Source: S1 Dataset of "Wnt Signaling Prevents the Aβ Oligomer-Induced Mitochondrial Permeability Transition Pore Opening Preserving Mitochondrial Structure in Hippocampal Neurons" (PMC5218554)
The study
The authors use cultured rat hippocampal neurons to examine how amyloid-β oligomers (Aβos), linked to Alzheimer's disease, affect mitochondria and the mitochondrial permeability transition pore, and whether Wnt3a signalling alters this.

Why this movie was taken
It is the control (no Wnt3a) recording for the live pore-opening assay; a separate movie shows a Wnt3a-treated neuron. Primary neurons from E18 Sprague-Dawley rats, 10 days in vitro, were loaded with calcein-AM and cobalt. Cobalt quenches cytoplasmic calcein, leaving the mitochondrial signal; calcein leaving the matrix when the pore opens would lower that signal. Single greyscale panel, calcein (FITC) channel, Olympus DSU IX81 spinning-disk microscope. The printed clock runs from 0 to 390 s, 40 frames, so about 10 s apart. The caption says Aβos were added at 300 s; the methods say 10 µM at 3 min, so the exact time is unsure. No scale bar is shown.

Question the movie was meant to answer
Does mitochondrial calcein fluorescence in a control neuron change over the recording, before or after Aβos are added, and if so when and where?

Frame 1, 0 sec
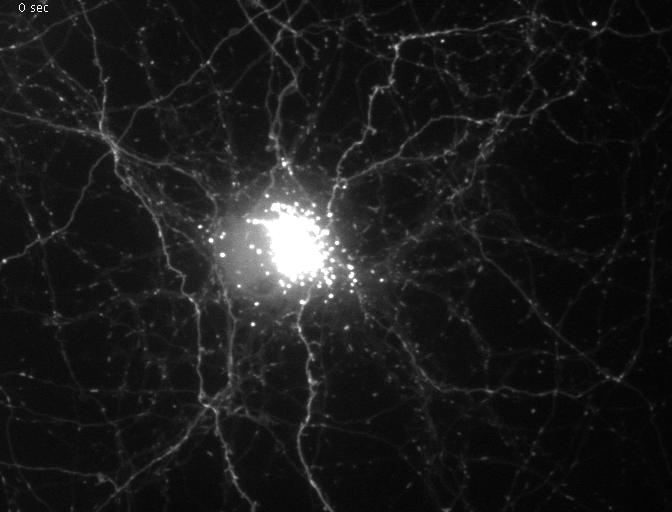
These hippocampal cells have taken up calcein-AM, and their esterases have trapped it as free calcein in both cytosol and mitochondrial matrix. Cobalt quenches the cytosolic share but is largely kept out of the matrix by the inner membrane, so each mitochondrion should hold its dye while that membrane stays sealed. The permeability transition pore, promoted by matrix calcium and oxidative stress and dependent on cyclophilin D, would break the seal: solutes up to about 1.5 kDa cross, the membrane potential collapses, and calcein leaves or meets cobalt. The experiment asks whether Aβ oligomers trigger this in a neuron without Wnt3a.

At the start, well before either stated addition time, the cell body retains abundant calcein, in a dense mass to one side of a dimmer region that may include the nucleus, with round bright spots scattered around it. The mass is probably packed perinuclear mitochondria, but it is saturated, so a modest early loss there could go unseen. The round spots could be mitochondria or dye-accumulating lysosomes; shape alone cannot decide. The surrounding neurites are thin and continuous, without widespread beading, and carry small puncta, probably mitochondria, over a faint continuous signal that suggests incomplete cytosolic quenching. One frame cannot show whether any pores are opening.

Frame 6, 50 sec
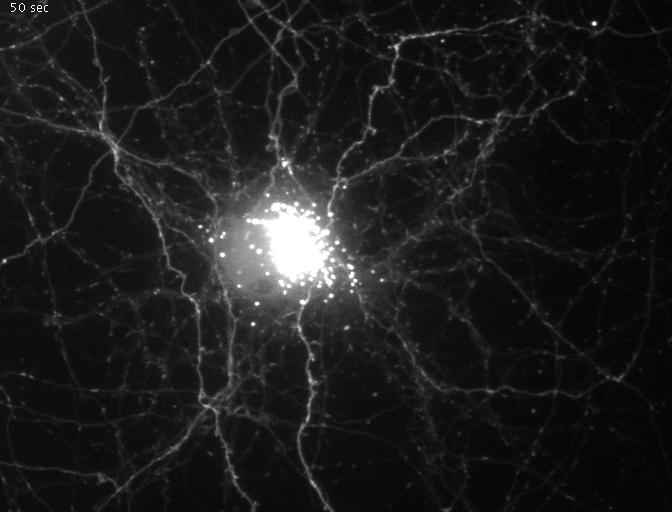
The neuron's mitochondria appear to be keeping their calcein over this first 50 s, as expected before any Aβ oligomers arrive: the separate round spots by the cell body hold their brightness and positions, and the neurites stay continuous. Widespread sustained pore opening should dim these spots as dye leaves the matrix and cobalt quenches it. The saturated mass cannot test for a small loss, and brief pore flickers, known from other work, could pass unnoticed at 10 s sampling.

The diffuse dye, by contrast, brightens slightly: the dimmer, possibly nuclear, region and the bright neurite shafts each gain about 6%. Esterases may still be freeing calcein, or focus may be settling. Leak from mitochondria into incompletely quenched cytosol is a third possibility, but the large spots show no matching loss. The companion Wnt3a neuron shows a similar small early rise, so it is probably not a response of this cell. Bleaching has not yet overtaken it, so the baseline is nearly, but not perfectly, flat.

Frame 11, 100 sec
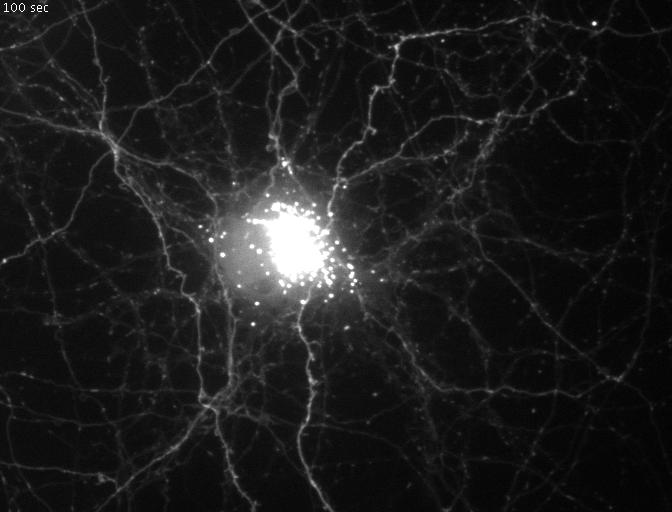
The neuron's mitochondria still show no sign of widespread pore opening at the cell body through 100 s, before either stated Aβ addition time. The separate round spots there stay in place and keep their brightness to within a few per cent, so the dye-holding compartments remain sealed. The dimmer part of the cell body also stays level, whereas it might brighten if calcein leaked out faster than cobalt could quench it. The saturated perinuclear mass keeps its outline but cannot reveal a small loss.

Most of these organelles are probably docked or crowded in place; in axons of other cultured hippocampal neurons about 77% of mitochondria are stationary or only oscillate (PMC2467486). The small puncta among the fine neurites behave differently: those lying off the bright shafts have lost about a tenth of their contrast since the start, while the shafts remain continuous. These puncta are probably neuritic or underlying glial mitochondria. Slight defocus could dim them, but early dye loss is not excluded.

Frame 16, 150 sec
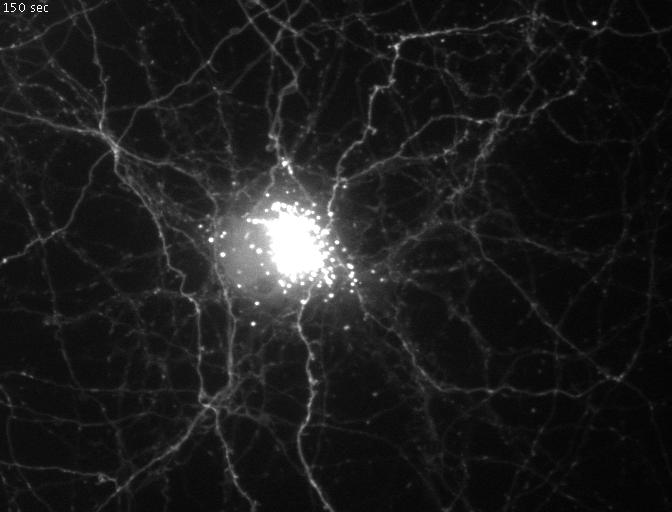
The neuron's mitochondria still show no widespread calcein loss at 150 s, 30 s before the earlier stated Aβ addition. The separate spots around the cell body keep their positions and are as bright as at 50 s, so whatever membranes enclose this dye remain tight. The perinuclear mass is still saturated and uninformative about small losses.

One small sudden change breaks the baseline, at 130 to 140 s. Spots at the cell body brighten by about 6%, the possibly nuclear region brightens slightly, and a short rod-like organelle over it, faintly visible earlier, stands out more. At the same time the small puncta among the neurites lose about a tenth of their contrast. Opposite changes at the cell body and in the thinner layer around it are best explained by a small focus jump, not by dye gain or pore opening, and neither stated addition falls here. The rod would suit a mitochondrion, whereas rounder, brighter spots could include lysosomes. Such a jump shows how an organelle leaving focus could mimic calcein release.

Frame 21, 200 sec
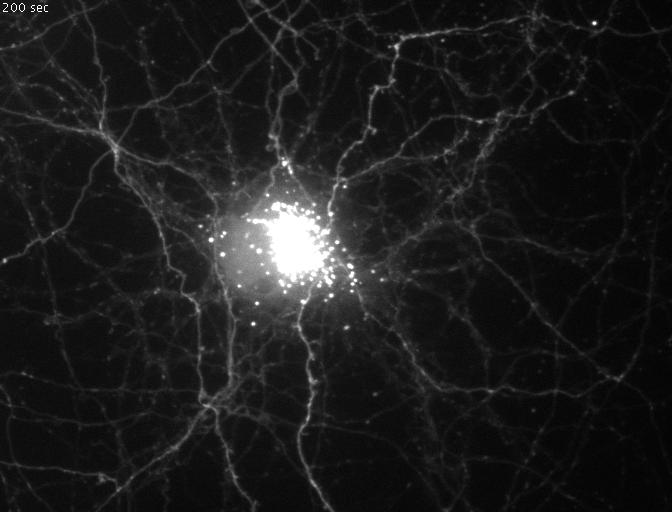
The neuron's calcein begins a slow general decline in this interval, but nothing resembles abrupt, widespread pore opening at 200 s, 20 s after the earlier stated Aβ addition. The separate spots around the cell body lose about 5% between 150 and 200 s, the saturated part of the perinuclear mass shrinks by about 5%, and the neurite shafts fade by about 4%. Positions hold, and the neurites stay continuous. The fall is already under way by 170 to 180 s and runs smoothly through 180 s, so it does not begin with an addition then.

Calcein is dimming together in the punctate compartments and in the diffuse neurite dye. That fits bleaching or continuing cobalt quenching better than a pore acting on mitochondria alone, although slow matrix release could contribute. The steady decline does not show resistance to Aβ: oligomers added at 180 s may need longer to raise matrix calcium or oxidative stress, and if addition came at 300 s this is still baseline.

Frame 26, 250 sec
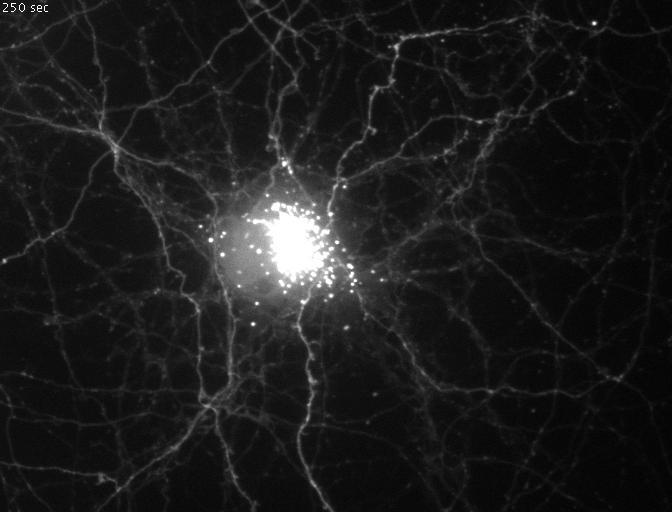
The neuron's slow calcein decline continues at 250 s without an abrupt loss from any group of organelles. The separate spots beside the cell body stay in place but are on average about 8% dimmer than at 200 s, so their dye is no longer strictly constant. If Aβ oligomers went in at 180 s, about 70 s of exposure has not caused broad, sudden pore opening; if they go in at 300 s, this is a falling baseline.

At the perinuclear mass, the saturated area shrinks by a further 9%, its outline becomes more ragged, and individual organelles along its edges separate more clearly. The dimming spots keep nearly the same width, so defocus is not the main explanation here. Neurite shafts and the possibly nuclear region also fade, by about 3% each. Bleaching or further cobalt quenching would dim all of these. The larger fall in the spots leaves room for some slow matrix loss, though different depths and camera saturation make that comparison uncertain.

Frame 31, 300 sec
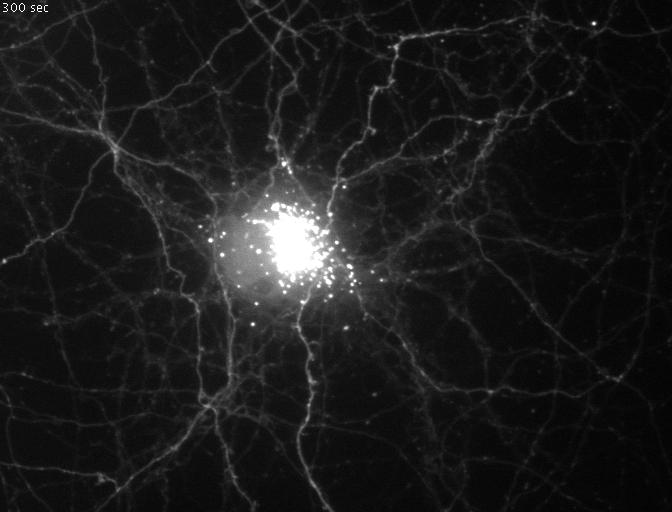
The neuron reaches 300 s, the later stated time for adding Aβ oligomers, with its calcein already falling but with no abrupt loss. The separate spots flanking the cell body and near the upper dendrite keep their places, but on average they have lost about 17% of their signal since 50 s, about 7% of it in the last 50 s. If the oligomers arrived at 180 s, two minutes of exposure has not caused sudden broad pore opening; if they arrive now, the baseline they act on is sloping, which must be allowed for.

The saturated part of the perinuclear mass shrinks by another 9%, and more organelles stand apart along its edge. Neurite shafts fade by about 5%. The possibly nuclear region dims very slightly, so no pool of unquenched calcein builds up there. A rounded, dye-poor area just below it, perhaps a vacuole, keeps the same contrast as before. Focus therefore looks stable, leaving bleaching, continued quenching or slow release as likelier causes of the fall.

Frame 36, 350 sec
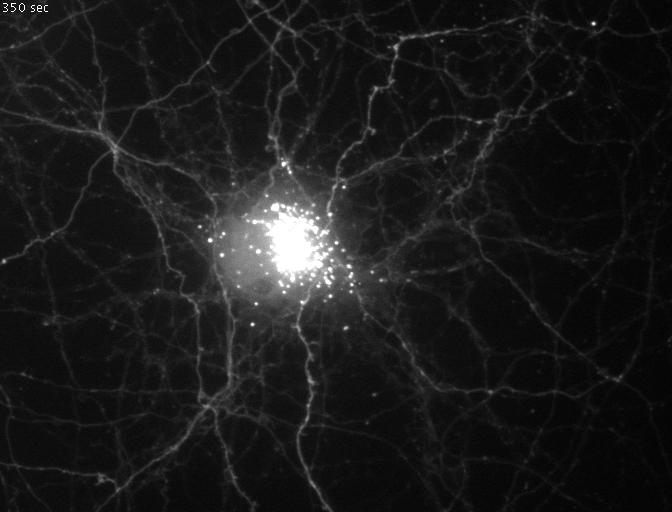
The neuron's mitochondria show no abrupt or widespread calcein loss by 350 s, 50 s after the later stated Aβ addition and 170 s after the earlier one. The separate spots on both sides of the cell body persist in place, but most keep dimming, by about 7% since 300 s, with no step and no steeper slope than before.

The perinuclear mass continues to break up: its saturated area falls by about 13%, and more individual organelles separate along its upper and outer borders. Part of that quickening may come from the camera limit, since a smooth fade uncovers more of a saturated mass as its core nears the limit. The neurite shafts fade by about 7%, as much as the spots, and the possibly nuclear region by about 3%. A fall shared by punctate and diffuse dye fits bleaching or further cobalt quenching. Slow release from a subset of mitochondria remains possible, because cobalt would quench escaping calcein, but the decline began well before 300 s and cannot be pinned on Aβ. The neurites stay continuous and unbeaded.

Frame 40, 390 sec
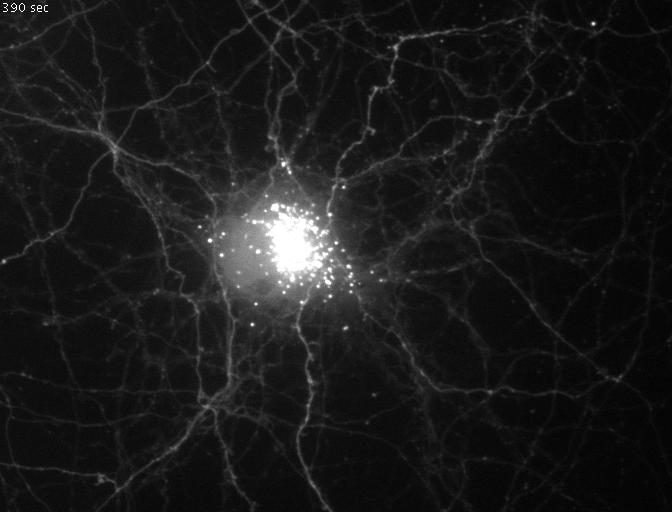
The neuron reaches the end of the recording at 390 s with no abrupt calcein loss, 90 s after the later stated Aβ addition and 210 s after the earlier one, but with clearly less dye signal than it had at first. The separate spots around the cell body stay in place yet have lost about a quarter of their brightness since 50 s, ranging from about a tenth to a half. The neurites stay continuous and unbeaded, but their shafts have faded by a similar quarter.

The saturated part of the perinuclear mass shrinks by another 13% and is now little more than half its area at 50 s, with many more organelles resolved within and around it. It erodes faster late on, but the isolated spots do not, so this is not a clear change of rate. Slow release from some perinuclear mitochondria is possible, since cobalt would quench the escaping dye. The matching fade of diffuse neurite dye points at least partly to bleaching or continued quenching. Saturation and the uncertain addition time prevent attributing the decline to Aβ-driven pore opening, and slower opening could follow after the recording ends.

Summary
This hippocampal neuron traps calcein inside its membranes while cobalt quenches cytosolic dye. Mitochondria should stay bright until the permeability transition pore opens and lets calcein out or cobalt in. Over the first minute the separate bright compartments hold their dye, while diffuse dye in the neurites and the possibly nuclear region rises by about 6%. Small puncta among the neurites fade early, by about 10% at 100 s and 30% at 200 s. Part of that is a sudden drop at 130 to 140 s, when spots at the cell body brighten instead, so a small focus jump is likely. From about 170 s the bright compartments fade steadily, to about 83% of their early signal at 300 s and 74% at 390 s, and the saturated perinuclear mass, probably crowded mitochondria, shrinks to little more than half its early area. Neurite shafts, which carry diffuse dye, also lose about a quarter from their early peak. No step follows 180 or 300 s, and the neurites stay continuous and unbeaded. Bleaching or continued cobalt quenching can explain the shared fade; slow release from some mitochondria could add to it.

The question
Yes, the neuron's mitochondrial calcein signal changes, but gradually. The bright compartments at the cell body decline from about 170 s, most visibly around the perinuclear mass, before either stated Aβ time (180 or 300 s), and continue to the end. The isolated spots show no step or faster loss after either time. The saturated mass does erode faster late on, but clipping exaggerates such a change. In other neurons (cerebellar granule cells), Aβ oligomers do cause calcein loss that cyclosporin A blocks (PMC2447871), so slow pore opening is plausible. The companion Wnt3a neuron also rises slightly and then fades before its Aβ at 300 s, which points to a shared background loss. It fades less by 390 s (neurite shafts to about 88% of their starting value, against 79% here). With one neuron each and different brightness, that difference cannot be credited to Wnt3a. The movie neither demonstrates Aβ-triggered opening nor excludes slower or partial opening.

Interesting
Small puncta among the neurites fade before the larger spots at the cell body do, and similar puncta in the Wnt3a neuron stay level over the first 100 s. Neuritic or glial mitochondria could lose dye sooner, but defocus explains at least the drop near 130 s. Confidence is moderate in the pattern and low in the cause; a mitochondrial marker, z-stacks and cyclosporin A would help separate these.

Isolated spots differ in how much they fade, from about a tenth to a half. The brightest are round and nearly stationary and may include lysosomes holding dye out of cobalt's reach, which would make them insensitive to the pore; saturation would also hide loss in the brightest. Their identity is uncertain. Co-labelling mitochondria and lysosomes, then opening pores with an inducer checked against cyclosporin A, would test this. In heart cells ionomycin did not lower calcein, and A23187 did so by carrying cobalt inward (PMC5487341), so an ionophore alone would not settle it.

The possibly nuclear region brightens early and ends only slightly dimmer than it began, while the spots fade more. Nuclear or cytosolic calcein may be incompletely quenched, though haze from the bright mass could contribute. Confidence is high that the signal persists and low about its source. A nuclear stain, shorter exposure and varied cobalt loading would test it.

